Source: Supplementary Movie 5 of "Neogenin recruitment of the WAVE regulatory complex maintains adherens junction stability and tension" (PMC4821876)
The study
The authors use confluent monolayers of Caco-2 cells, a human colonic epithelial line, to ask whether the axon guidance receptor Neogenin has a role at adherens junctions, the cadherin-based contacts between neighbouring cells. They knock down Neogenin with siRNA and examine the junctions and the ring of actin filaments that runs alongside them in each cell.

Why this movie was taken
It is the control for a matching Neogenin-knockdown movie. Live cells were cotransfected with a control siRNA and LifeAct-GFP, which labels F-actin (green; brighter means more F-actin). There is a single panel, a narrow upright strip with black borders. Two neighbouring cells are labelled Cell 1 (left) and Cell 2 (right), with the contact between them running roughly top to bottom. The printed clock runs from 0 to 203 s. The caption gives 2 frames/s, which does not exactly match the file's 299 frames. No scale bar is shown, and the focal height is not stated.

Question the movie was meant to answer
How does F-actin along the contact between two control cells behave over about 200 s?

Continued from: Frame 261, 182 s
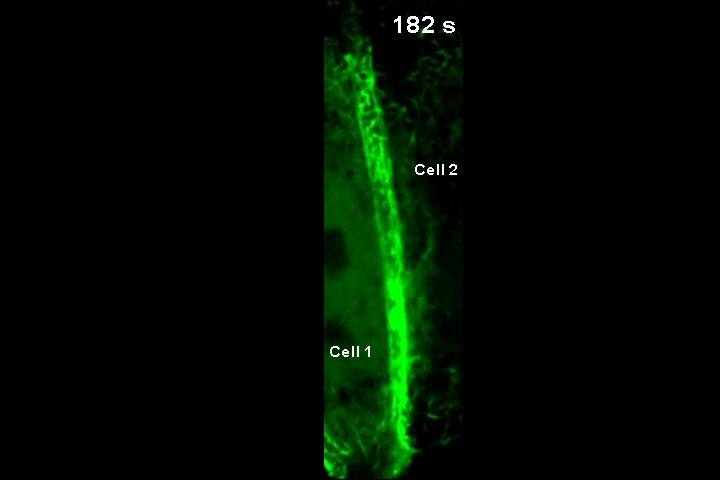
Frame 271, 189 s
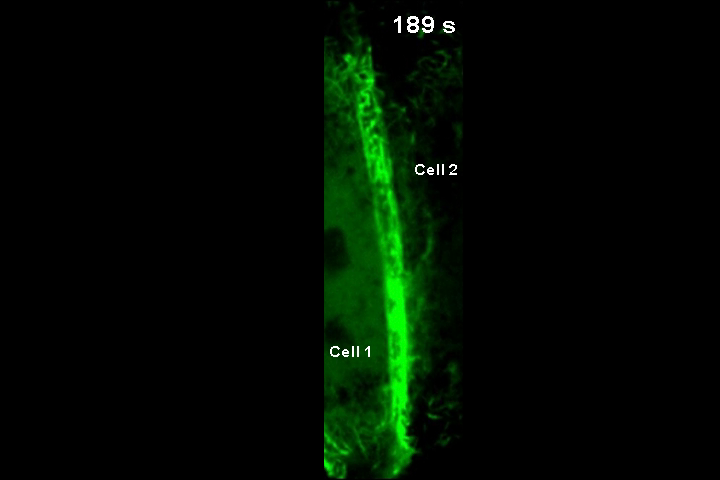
The two cells keep their belt in place for another 7 s, while Cell 2 reorganises a short F-actin branch on the upper belt. At 182 s this branch projects almost straight out from the arched loop; by 189 s its outer part is less distinct and slopes back along the belt's edge. Myosin or cross-linkers may have drawn it toward the edge bundle, or it may have partly disassembled while other filaments formed nearby; one 7 s step cannot separate these. A branch here was also lost at 133 s, so this site probably makes and loses side branches repeatedly.

Just above, the hooked strand and lower diagonal strut hold their arrangement, the strut now for about 105 s, which argues against a general loss of focus. Cell 2's thin process and its outer spot persist faintly, while the curved strand beside the mid-belt becomes brighter, as bundling of more filaments into it would produce.

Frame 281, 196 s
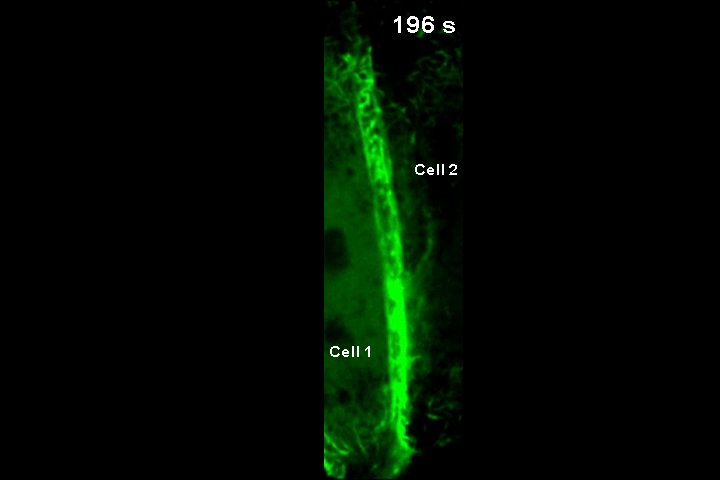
The two cells hold their belt in place for another 7 s, and little in its F-actin changes. In the upper mesh, the hooked strand stays separated from Cell 2's edge strand, and the lower diagonal strut persists, joined now for about 112 s. Near the lower end, F-actin still runs past the site of the cleft more brightly than when the cleft was deepest, so the repair of that route holds, though Cell 2's side remains notched.

In Cell 1, the hazy projection and the bright cluster beside the lower belt keep their places and strength, so the loss seen at 182 s has not continued. In Cell 2, a spur beside the slit becomes slightly brighter, while the curved strand beside the mid-belt and the faint oblique streak between it and the belt stay much as they were. A balance of assembly and disassembly would keep these structures in place, although LifeAct cannot show how fast their filaments are exchanged.

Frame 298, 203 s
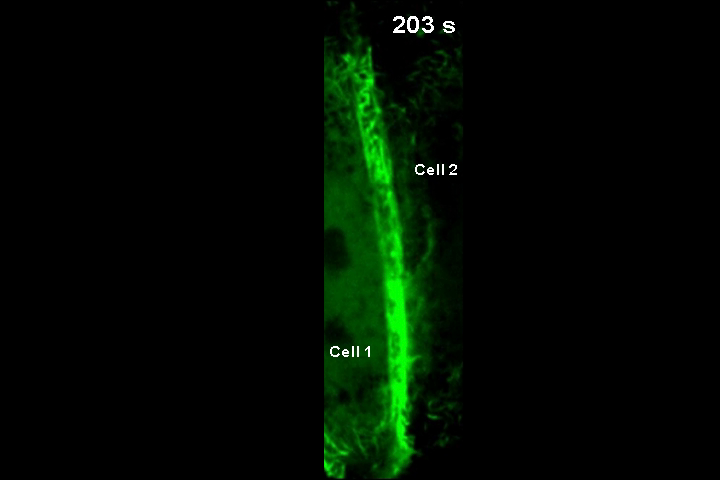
The two cells end the recording with their belt in place, and the last 7 s bring only small changes in its F-actin. In the upper mesh, the crown of the arched loop becomes slightly more angular, probably as a few filaments are exchanged or shifted within a cross-linked bundle. The lower diagonal strut just above stays distinct, so this link has lasted about 120 s, and the hook above it remains parted from Cell 2's edge. In the lower half, the divided slit is shallower than early on. Cell 2's curved strand beside the mid-belt persists.

Over 203 s, these control cells thus keep the bundles along their contact while the links between them are remodelled, including a cleft near the lower end that almost cut the dense F-actin and was then partly bridged. The upper belt also ends narrower and dimmer than it began. Local assembly and disassembly, with cadherin–catenin anchorage, would explain this, but LifeAct measures neither turnover nor tension. Whether the stability needs Neogenin can be judged only against the knockdown movie.

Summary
Two Caco-2 cells keep a nearly straight F-actin belt along their contact for 203 s, while the actin inside and beside it is remodelled. Such belts are known to be anchored through E-cadherin and catenins, built by Arp2/3 and formins, and pulled on by myosin II [PMC12669973]; LifeAct shows only the F-actin. The halves of the belt change differently. The upper half narrows and loses about a sixth of its signal, against about 5% for Cell 1's diffuse signal. The dense lower half fills in: its slit becomes shallower after about 91 s. Near the lower end a cleft from Cell 2's side deepens from 84 to 112 s, leaving only dimmer strands, and is partly bridged again by about 182 s. In the upper mesh, one diagonal strut detaches at one end from 147 s and becomes a hook, while another lasts, joined, for about 120 s. In Cell 1's cortex, a comma-shaped structure fades gradually while a cluster beside the belt persists. Cell 2 extends a thin process at 42 to 70 s, then loses a patch beside the mid-belt and gains a curved strand. Local assembly and disassembly would probably explain this, although sliding and focus changes could contribute.

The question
The cells keep F-actin along the contact as a lasting belt, and a bright route runs along it at every time point. Changes between images 7 s apart are small, but they add up: most of the fine pattern in the belt is replaced by the end, and the cleft shows that even dense F-actin can be locally interrupted and rebuilt. In the matching knockdown movie, the contact has a thinner, irregular strand, and up to about 40% of its length lacks strong F-actin near 150 s; no comparable gap appears here. The movie answers clearly for belt persistence, but only partly for dynamics: it covers one contact, faster exchange is missed, the densest F-actin is too bright for small losses to show, and LifeAct measures neither turnover nor tension. One contact per condition, at unknown display settings, supports but cannot prove a role for Neogenin.

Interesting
The cleft opens and is then bridged again at one site, while Cell 1's strand runs past it. Severing or myosin pulling on Cell 2's bundle could cause this. I am sure it opens, less sure it is repaired rather than covered by F-actin from another height; two-colour LifeAct in the two cells, with E-cadherin and myosin II, would show whose bundle fails and whether adhesion holds.

Two neighbouring diagonal struts have opposite fates: one detaches into a hook, the other keeps its course. Heavier cross-linking or better anchorage may protect the second. I am fairly sure of the difference, not its cause; photobleaching actin-GFP in each and co-imaging α-actinin or myosin II would test this.

Cell 2's curved strand sharpens from about 112 s as the patch beside it fades. Cortical filaments may be bundling there, possibly under tension. I am moderately sure it forms rather than enters focus, since the belt stays equally sharp; fast z-stacks and local photoactivation of actin would test this.

